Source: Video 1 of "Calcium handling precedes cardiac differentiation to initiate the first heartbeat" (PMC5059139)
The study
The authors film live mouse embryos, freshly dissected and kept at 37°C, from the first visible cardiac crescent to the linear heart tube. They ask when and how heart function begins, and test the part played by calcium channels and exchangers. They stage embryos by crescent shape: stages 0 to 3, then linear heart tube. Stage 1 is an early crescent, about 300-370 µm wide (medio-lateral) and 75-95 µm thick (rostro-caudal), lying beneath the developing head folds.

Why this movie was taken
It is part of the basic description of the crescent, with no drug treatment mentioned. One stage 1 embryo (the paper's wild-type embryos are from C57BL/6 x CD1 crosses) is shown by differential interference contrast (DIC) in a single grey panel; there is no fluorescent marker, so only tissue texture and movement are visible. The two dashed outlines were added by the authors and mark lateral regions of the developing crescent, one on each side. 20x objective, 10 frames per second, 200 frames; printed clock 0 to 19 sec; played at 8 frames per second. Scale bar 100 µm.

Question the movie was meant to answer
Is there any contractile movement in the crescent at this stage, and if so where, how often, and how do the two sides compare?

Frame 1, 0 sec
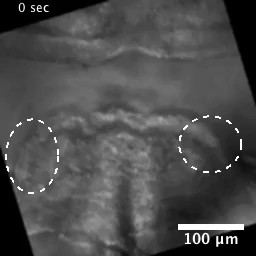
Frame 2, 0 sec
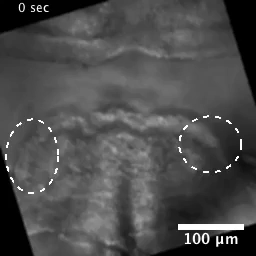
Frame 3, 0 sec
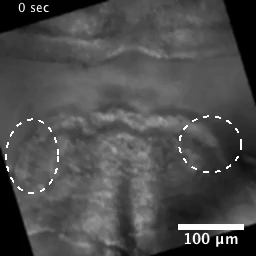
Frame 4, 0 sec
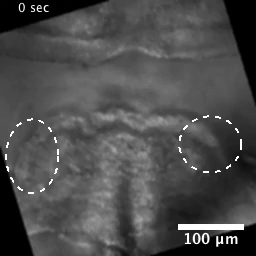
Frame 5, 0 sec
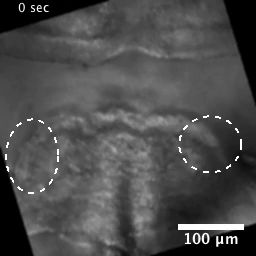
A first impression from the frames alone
One arm leads every beat, and the other follows one-to-one with a nearly fixed delay. Frames (measured in the notes): 26 complete contractions on each side, about 80 per minute. The ridged arm trails the streaked arm by about 0.18 sec, with about 0.01 sec spread, and the order never slips or reverses. Established knowledge: uncoupled oscillators normally drift apart, so a fixed delay implies coupling or a common driver. Inference: excitation probably starts on the streaked side and crosses the arch at roughly 1.5 mm per second, so a dominant pacemaker side and reliable conduction exist before a tube forms. The background names no leading side. The embryo's left and right are not stated here, so any link to left-right identity is open.

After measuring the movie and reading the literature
Every early heartbeat crosses the crescent one way
In one filmed mouse embryo, all 24 scored beats of the forming heart began on the side at the left of the picture and reached the other side about 0.14-0.18 seconds later as a calcium wave crossed the midline, which the source paper already shows in a figure and a companion movie.

The earliest mouse heart is a crescent with two arms joined by an arch. The first reader saw both arms beating, one always ahead. In this single embryo that holds in 24 of 24 scored beats.

What could not be tested comes first. No movie cuts the arch or blocks cell coupling, no other beating crescent was available as a movie, and 10 frames per second is slow. A test of whether beat-to-beat intervals on one side predict the other was not significant (r = 0.24, p = 0.27), though measurement noise may hide it.

In the DIC movie the arms have equal periods, 0.747 and 0.748 s. The arm at image right trails by about 0.175 s, with a spread of 0.02-0.03 s, not 0.01, and a possible lengthening of 0.03-0.05 s across the movie. A DIC trace has no natural sign, but folding all beats into one cycle shows contraction, relaxation and rest in each arm, shifted on the right.

The best evidence came from the file decoded as media3, which is the same recording with calcium in colour. Calcium lights the left arm first, then the arch and right arm. It rises 0.138 s later on the right in 25 of 25 rises, and each arm's movement follows its own calcium. The right arm is thus activated and not just dragged. Timing along the arch is not even: most of the delay arises in the left half, and contraction follows calcium more slowly on the right. Readout within a frame could inflate the delay but cannot make all of it. Stage 0 movies show only unsynchronised cells.

Propagated activation is therefore seen in one embryo; the mechanism, the pacemaker site, and driver-follower against mutual coupling are untested.

The source paper already reports it: calcium transients propagate laterally across the midline, and Figure 2B shows them left first, right last. For contraction alone it left 'synchronization' or a shared rate open. What is added is the per-beat delay and its agreement between motion and calcium.

This embryo beats at 80 per minute against the paper's 24-34 for stage 1, so absolute delay and the rough 1.6-1.9 mm/s should not be generalised.

A lead remains. By the paper's labels image left is the embryo's right. That side leads here, appears by eye to lead in 16 of 17 beats of a plotted embryo, and stays active last in two drug-treated embryos; an earlier paper shows one heart starting on the right. These few chosen examples cannot establish a right-side bias.

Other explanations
1) Two uncoupled foci with the same rate. For: interval test not significant. Against: periods equal within error, little drift, slow wander shared, calcium crosses the tissue between them. About 0.05.
2) Mutually coupled oscillators with a stable lag. Not separated from driver and follower here; the similar absolute lag (roughly 0.1 s) in a plotted embryo beating at about 24/min leans against a fixed fraction of the cycle, by eye only. About 0.2.
3) Passive pull of the right arm. Against: it has its own calcium transient before its movement. As sole cause about 0.01; contributes to weak central motion.
4) Readout delay within a frame. It can be at most 0.1 s, and about 0.07 s for the distance between the arms if readout ran along the picture width, so it could inflate the delay. It cannot give 0.138-0.175 s, and the flat calcium timing in the right half does not fit a linear scan. As full cause about 0.02. Methods name a spinning disk for DIC.
5) DIC sign error: excluded by quiet phase and calcium.

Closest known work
NEAREST: PMC5059139 (source; passages, figures and supplement opened). Same: calcium wave left to right across the crescent, in this recording. Left as new: only the per-beat delay, its spread, and the match of motion to calcium.
PMC4285868 (opened, passages only): difference-filtered brightfield of early mouse hearts, one example with initial contraction 'on the right side of the heart'; force rhythms on both sides of the crescent. Differs: no arm-to-arm delay in the passages read.
PMC5715694 (review; opened, passages only): optical mapping of first activation in 7-9 somite chick hearts. Differs: species, later stage.
Goss 1952 and Hirota 1985 known only as cited in the source, not read.

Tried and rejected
Strict peak picking on the right arm mismatched beats (interval SD 0.15 s, period 0.742±0.004 s); replaced by template timing. The upper rim of the right outline ('Ledge') has no reliable beat signal (skew 0.07), delays scatter with SD 0.3 s; discarded. Interval correlation as a coupling test: negative, and only moderate even between two left regions (r = 0.50), so weak as a test. media2 as the stage 1 transient: it holds slow single-cell events over 97 s. One dark frame near 190 in media3 lies after the window used. My first statements 'delay is the same for calcium and motion' and 'no measurable drift' were too strong and are corrected. Searches for later papers on side dominance found none among open papers.

